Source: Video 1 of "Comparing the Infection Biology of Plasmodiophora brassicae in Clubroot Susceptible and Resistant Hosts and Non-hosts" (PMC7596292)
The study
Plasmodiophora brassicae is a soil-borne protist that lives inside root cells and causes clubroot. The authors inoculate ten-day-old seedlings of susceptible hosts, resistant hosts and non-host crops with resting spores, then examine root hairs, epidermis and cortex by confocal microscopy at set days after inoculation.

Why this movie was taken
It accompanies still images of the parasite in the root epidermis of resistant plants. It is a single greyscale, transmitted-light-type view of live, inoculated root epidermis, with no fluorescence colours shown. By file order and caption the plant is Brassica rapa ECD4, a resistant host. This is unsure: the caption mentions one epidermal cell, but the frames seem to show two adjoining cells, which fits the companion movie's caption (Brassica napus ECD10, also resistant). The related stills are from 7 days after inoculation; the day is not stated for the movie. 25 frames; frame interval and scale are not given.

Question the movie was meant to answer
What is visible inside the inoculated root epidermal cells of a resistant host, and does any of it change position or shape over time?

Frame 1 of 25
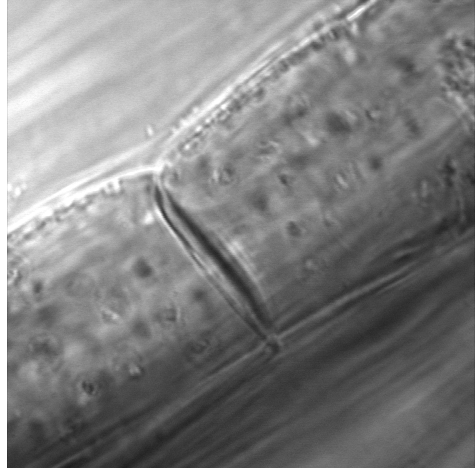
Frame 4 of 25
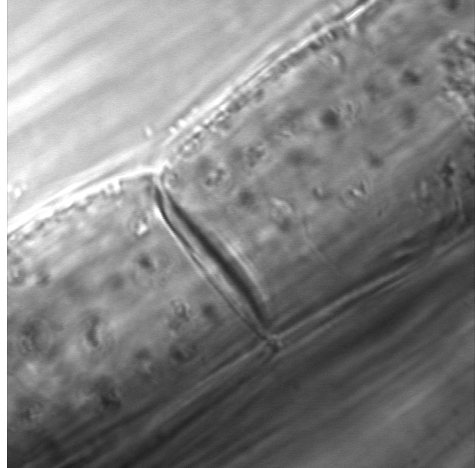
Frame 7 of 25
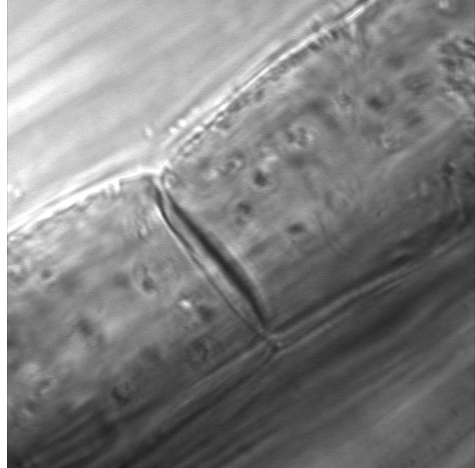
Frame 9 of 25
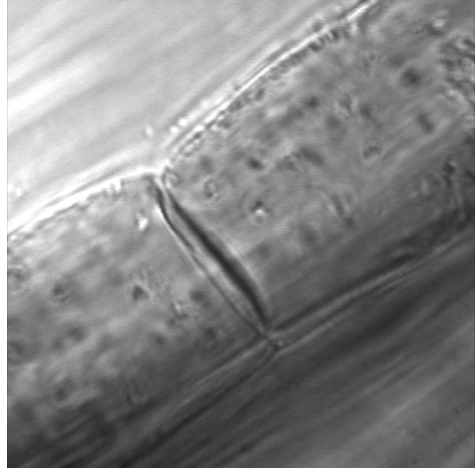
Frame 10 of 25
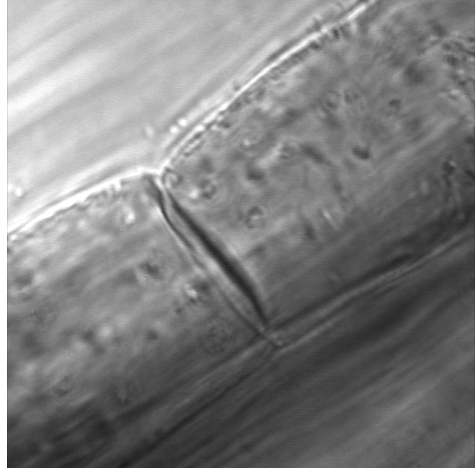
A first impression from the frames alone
A body seems trapped in one small pocket and alternates between a bright spot and a streaked or ringed form. Seen: one spot near the upper cross wall is occupied in nearly every frame. It is a compact bright spot in frames 1, 4 and 8-11, a streaked patch in 2 and 5-7, and a dark or grainy body with fringes in 13-20, wandering only about a body diameter or two. Most lumen bodies cannot be followed for even a few frames. Inference: this may be one tethered or docked particle that rotates, vibrates or bobs in depth, such as a zoospore held by its flagella or pressed into the corner cytoplasm. An organelle held in a strand, or successive visitors to the same corner, would look similar. The notes treat its appearances as separate episodes.

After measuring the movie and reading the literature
One body lingers, but is not shown trapped
One small body near the cross wall stays in view for at least 22 of 25 frames while turning from bright to grainy to dark, but it wanders no more tightly than several other bodies, so nothing shows that it is trapped or tethered.

No test of attachment could be run: this greyscale movie has no z-sections, frame interval or label. What follows concerns one body in one cell of one movie.

The body is real. Near the outer end of the cross wall it is present in 22 of 22 frames, well above background. It looks bright, streaked or grainy, bright again, then dark, then grainy. A strict linking test follows it for 24-25 frames, never reached in 200 shuffles of frame order per setting. So one body is much likelier than a queue of visitors, although the last three frames are less certain. The first reader was also right that most bodies cannot be followed: only 1-3 of 24 in this cell and 0-1 of 27 in the larger cell last 22 frames. My first report overstated the neighbours, and I withdraw that.

Trapping is a different matter. Over frames 1-22 the body takes steps of 1-14 pixels, covers about two body widths and ends 39 pixels from its start. At short lags it moves like a free walker (exponent 1.04). Among 13 other bodies that could be followed for 12 frames, 5 stayed tighter than this one in its first half and 11 stayed tighter than it in its second. Its site is not specially busy either: 17 of 190 grid points match it.

Some measurements lean the other way. Its steps are small (only 2 of 13 are smaller), its displacement stops growing at long lags, and the simulation rules out only a firm tether. A soft hold therefore remains possible, at roughly 15%, and a host granule at about 12%.

The changing look is probably optical: a small refractile body seen above, in and below focus. That is inference. Eleven of 13 others show both bright and dark forms, but only 4 of 13 change in a demonstrably ordered way. Figures 2C and 3A of the paper show bright and dark bodies together.

The paper already describes zoospores moving in the lumen as swimming, without tracking any. Whether this body swims, diffuses or is a zoospore at all is untested. Related zoospores in water swim at 28 um/s, but no speed can be computed here.

By eye, Movie 1 matches Figure 2C (ECD10) and Video_2 matches Figure 3C (ECD4), so the files or captions are probably swapped.

Verdict: a real, unusually followable body, whose trapping is not shown; new only as one track.

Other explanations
1. Docked, tethered or softly held body that rotates or bobs (about 15%, raised). For: small steps, lingers 22 frames, displacement falls at long lags. Against: a simulated firm tether gives exponent 0-0.68 against 1.04 observed; it moves on in frames 13-24 (exponent 1.35). A soft tether (0.29-1.00; spread 7.8-13.8 px, observed 11.6) is barely disfavoured. No attachment seen.
2. Host organelle or granule in cytoplasm or vacuole (about 12%). For: no label in the movie; slow steps. Against: 7-dpi stills of the matching plants show dye-labelled bodies of similar look, though not this body.
3. Successive visitors (about 7%). For: about 20 bodies per frame, and another body lies at (149,241) in frame 24. Against: unbroken mutual links, never matched by shuffles.
4. Noise, drift or compression (under 1%): controls in checks.

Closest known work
Nearest: PMC7596292 (source, opened): the same cells, with bodies described as swimming zoospores. Left as new: only the track of one lingering body, which does not change that account.
PMC8921600 (opened, passages): Spongospora subterranea zoospores free in water at 28.04 um/s. A related parasite, outside the host and fast; no speed comparison is possible here.
PMC4038436 (opened, passages): Brownian-looking micro-particles in banana cells, assigned to bacteria. Similar ambiguity, different host and object.
PMC6562123 (opened, passages): live imaging of P. brassicae in plants; no zoospore tracking in the passages returned.
PMC9751365 (opened, passages): primary versus secondary zoospore infection; no swimming or movie passage returned.
Liu et al. 2020, the group's earlier life-cycle paper, was not found by search and not read.

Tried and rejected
Drift or focus jump: too small. Specially occupied site: 17 of 190 grid points equal or exceed it. Firm tether: disfavoured; soft tether not excluded. My earlier claim that many neighbours are equally followable: withdrawn after mutual linking. My earlier claim that several neighbours look more confined: narrowed to the 12-frame counts, because two of the a check tracks are unreliable and one, (343,126), actually spreads wider. Contrast cycle as a feature of all bodies: not shown (4 of 13 ordered). Video_2 linking: uninformative because shuffles do as well. Speed in um/s: no frame interval, and the Figure 2B and 2C scale bars seem inconsistent by eye. Trackable bodies are a biased sample, favouring slow ones.

